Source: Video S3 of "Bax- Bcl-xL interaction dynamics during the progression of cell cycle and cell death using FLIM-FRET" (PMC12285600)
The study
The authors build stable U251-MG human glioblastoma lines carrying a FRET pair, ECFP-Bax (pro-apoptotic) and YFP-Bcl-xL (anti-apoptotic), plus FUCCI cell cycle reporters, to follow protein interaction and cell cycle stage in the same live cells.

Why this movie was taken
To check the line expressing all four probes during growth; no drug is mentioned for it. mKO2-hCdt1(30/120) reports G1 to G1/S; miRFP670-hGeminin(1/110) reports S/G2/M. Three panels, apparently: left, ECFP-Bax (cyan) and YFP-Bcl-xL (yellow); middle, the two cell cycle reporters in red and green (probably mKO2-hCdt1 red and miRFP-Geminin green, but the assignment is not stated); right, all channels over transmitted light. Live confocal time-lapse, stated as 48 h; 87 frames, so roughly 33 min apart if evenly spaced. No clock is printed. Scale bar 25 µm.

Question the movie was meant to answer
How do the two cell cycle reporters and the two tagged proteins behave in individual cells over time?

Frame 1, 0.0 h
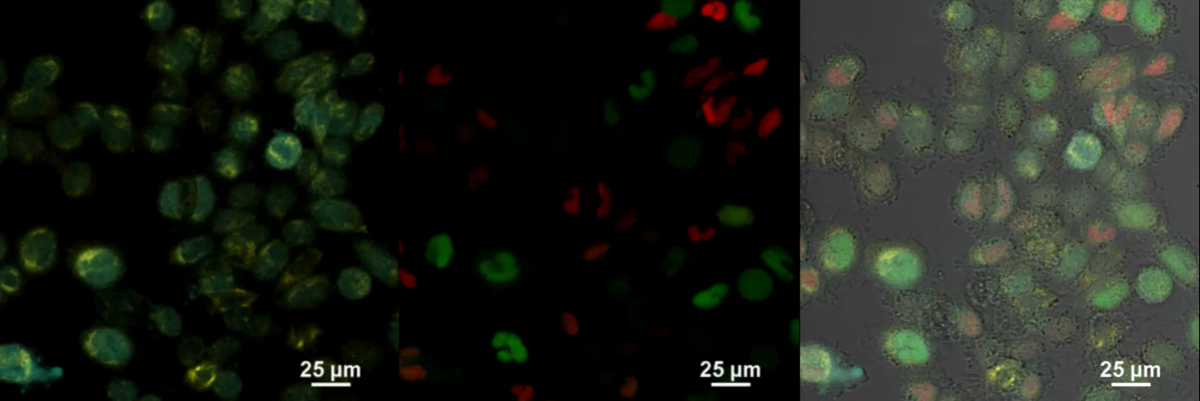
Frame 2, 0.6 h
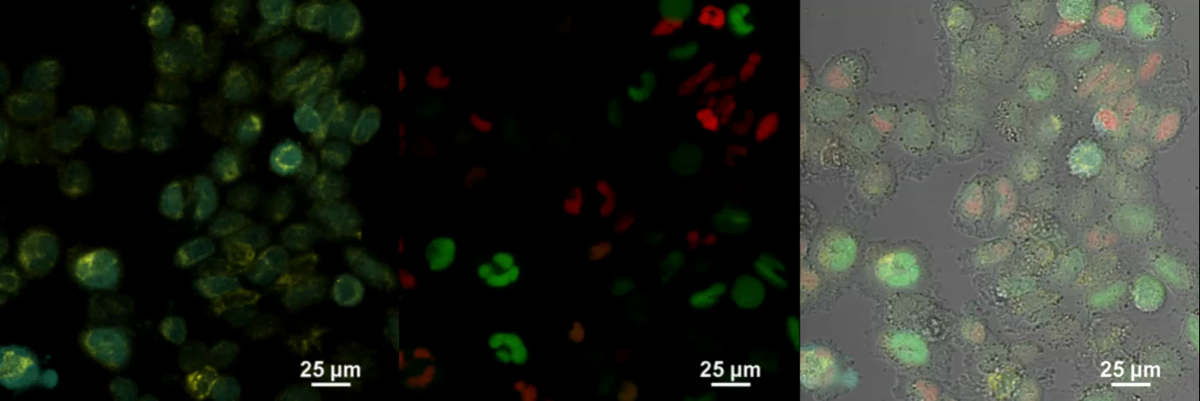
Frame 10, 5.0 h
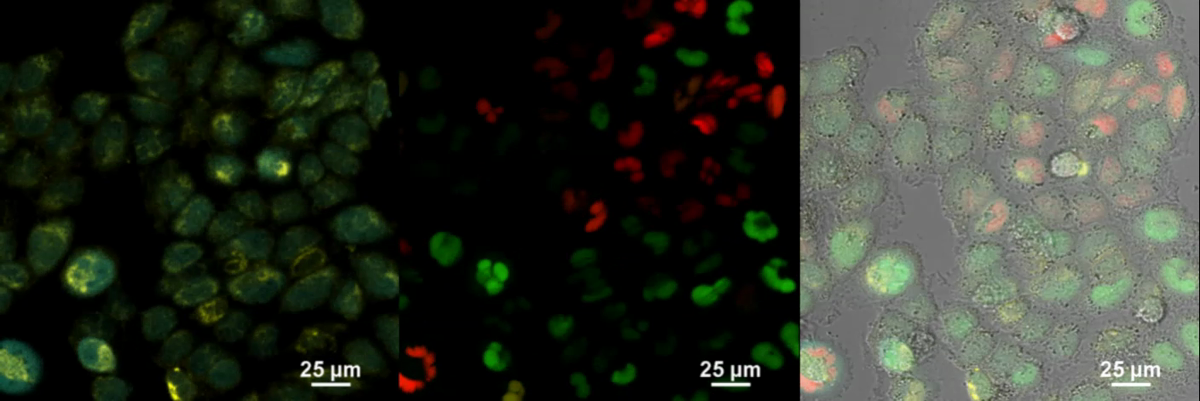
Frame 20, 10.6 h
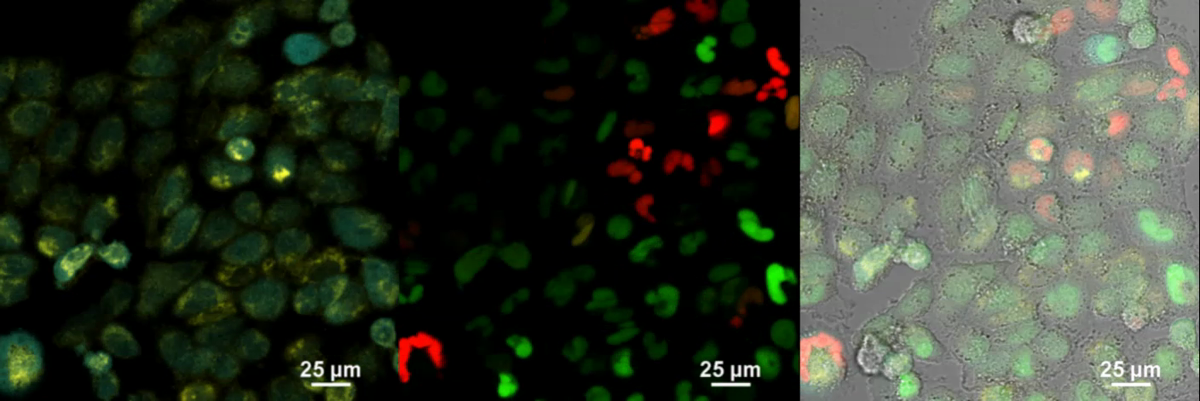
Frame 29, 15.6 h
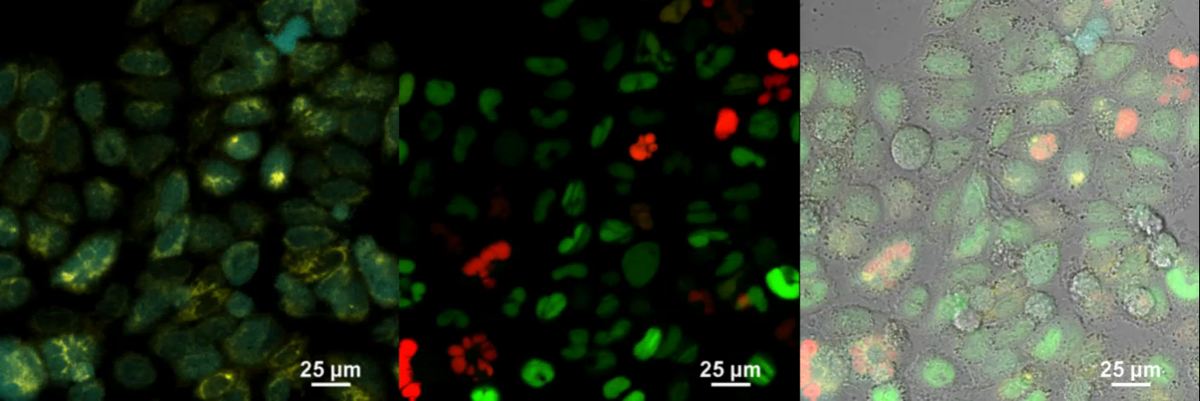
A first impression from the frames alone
Probable sisters leave G1 hours apart but enter mitosis almost together. Seen: the pair can apparently be followed through the contact sheets. One partner loses Cdt1 around 5-7 h; the other holds it to about 8-9 h. Both then carry geminin, lie one above the other, and by 22.3-22.9 h both are round with geminin throughout. The notes described the early pair and the late mitoses separately and did not join them. Inference: the lag at G1/S seems to be absorbed in S/G2, so the later cell has the shorter S/G2. Coupling could come from inherited factors, neighbour contact or a shared timing signal; if they were one binucleate cell, synchronous mitosis would be trivial. Both also exit abnormally as a beaded chain, so a shared inherited defect is possible.

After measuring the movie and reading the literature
Neighbours divide together; their earlier lag is uncertain
One pair of touching cells can be followed from G1 into mitosis within the same half-hour, but which of them left G1 first depends on the marker used, so whether one cell caught up with the other cannot be decided from this movie.

What cannot be tested comes first. The birth of the pair was not filmed, there is no S-phase marker, and no other movie carries both reporters, so sisterhood and compensation across sister pairs are untested. A test of my own first explanation, that the lag is only reporter brightness, did not sustain it.

What is seen, in 1 of 1 pair: the two Cdt1-positive cells of frame 1 are the two cells that round up at 22 h. Tracking in every frame shows no swap. Both are elongated at frame 40 and round at frame 41, with separate outlines, so they are not one binucleate cell. The 'beaded chain' is the blebbing bridge of the upper cell's division; one neighbour has a similar one, and the upper daughter flattens.

The G1/S lag is unsure. The upper cell's early dimming comes with falling CFP, so it is largely focus or flattening. The colour crossover puts the lower cell 3.5 frames, about 2 h, later. Five of nine measures agree that it is later, including raw Cdt1 half-fall and the Cdt1 tail; four, among them early geminin rise and CFP-corrected Cdt1 half-fall, put it earlier. Scaling for brightness leaves 1.5-2.2 frames.

Across the field, 15 tracked cells with brighter Cdt1 had shorter crossover-to-mitosis times. If brightness alone made this, scaling should remove it; it fell only from -0.75 to -0.67, and the brighter cell was later in 13 of 21 pairs, near chance. So a real link between late G1 exit and short S/G2 remains possible, but the measure shares its time axis and only cells dividing inside the movie count.

Is the coincidence special? Five of 25 pairs with similar crossovers entered mitosis within a frame; the other four were not neighbours, being at least twice as far apart. Two pairs closer than this one differed by 11 and 12 frames. Chance is therefore plausible and contact alone is unlikely to be enough; sisterhood would fit but is inferred from mirror-image nuclei only.

The paper does not report pair timing in the text, Figures 2-4 or supplement pages 2-6. Published work finds similar sister timings, no offset between sibling differences in different phases, and unclear FUCCI boundaries.

Conclusion: a real pair and a real coincidence at mitosis, of a kind already known in sisters; catch-up in S/G2 cannot be decided from one pair.

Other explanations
1. Real G1/S lag absorbed in S/G2 (about 20%). For: S/G2 24.5 vs 21.2 frames in U and L; across the field late-crossing cells had shorter S/G2 (15 cells, rho -0.76), so the relation, if real, is not special to this pair. Against: order reverses with early geminin and CFP-corrected Cdt1; the field correlation shares its time axis and is limited to cells that divided inside the movie.
2. Chance (about 30%, overlaps with the others). For: many mitoses around frames 35-50; of 25 non-independent pairs with similar crossovers, 5 entered mitosis within one frame, and the other 4 lay 79-156 px apart against 39 px here, so they were not neighbours. Two pairs nearer than this one (30 and 32 px) differed by 11 and 12 frames, so nearness alone does not synchronise. Against: mirror-image nuclei in one outline at frame 1.
3. Binucleate cell (<5%): separate outlines and two round cells.
4. Shared inherited mitotic defect (<5%): ordinary blebbing bridge, similar in 1 neighbour.
5. Contact or shared signal: untestable with 1 pair.

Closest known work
PMC6423720 (opened at passages) is nearest. Same: sister phase durations and whether differences in one phase are offset in another. It finds strong sister correlation, no correlation between sibling differences in different phases, and calls FUCCI boundaries unclear. Differs: PCNA reporter, RPE, U2OS and H9 cells, many pairs. 
PMC7018508 (opened at passages): states that similar cycle lengths in sisters are found across many cell types and warns of censoring bias; lineage trees of human cancer and mouse stem cells. 
PMC6299096 (abstract opening only): sister fates similar, not due to proximity. 
PMC6342071 and PMC4036001: tried, not in the collection. 
Left as new: nothing established; at most one U251 pair.

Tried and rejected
Pure brightness artefact: tested on 15 cells and not sustained; the 0.95 correlation between brightness and the shift caused by scaling is arithmetic and is not counted as evidence. Binucleate cell and abnormal exit: rejected. Tracks with swapped cells (753,293; 747,241) and one without true rounding (654,222) were left out; mitosis of (516,97) set by hand to frame 52; geminin timings missing in 2 of 15 cells. The pair's own birth is before the movie, so sister versus unrelated pairs could not be compared.

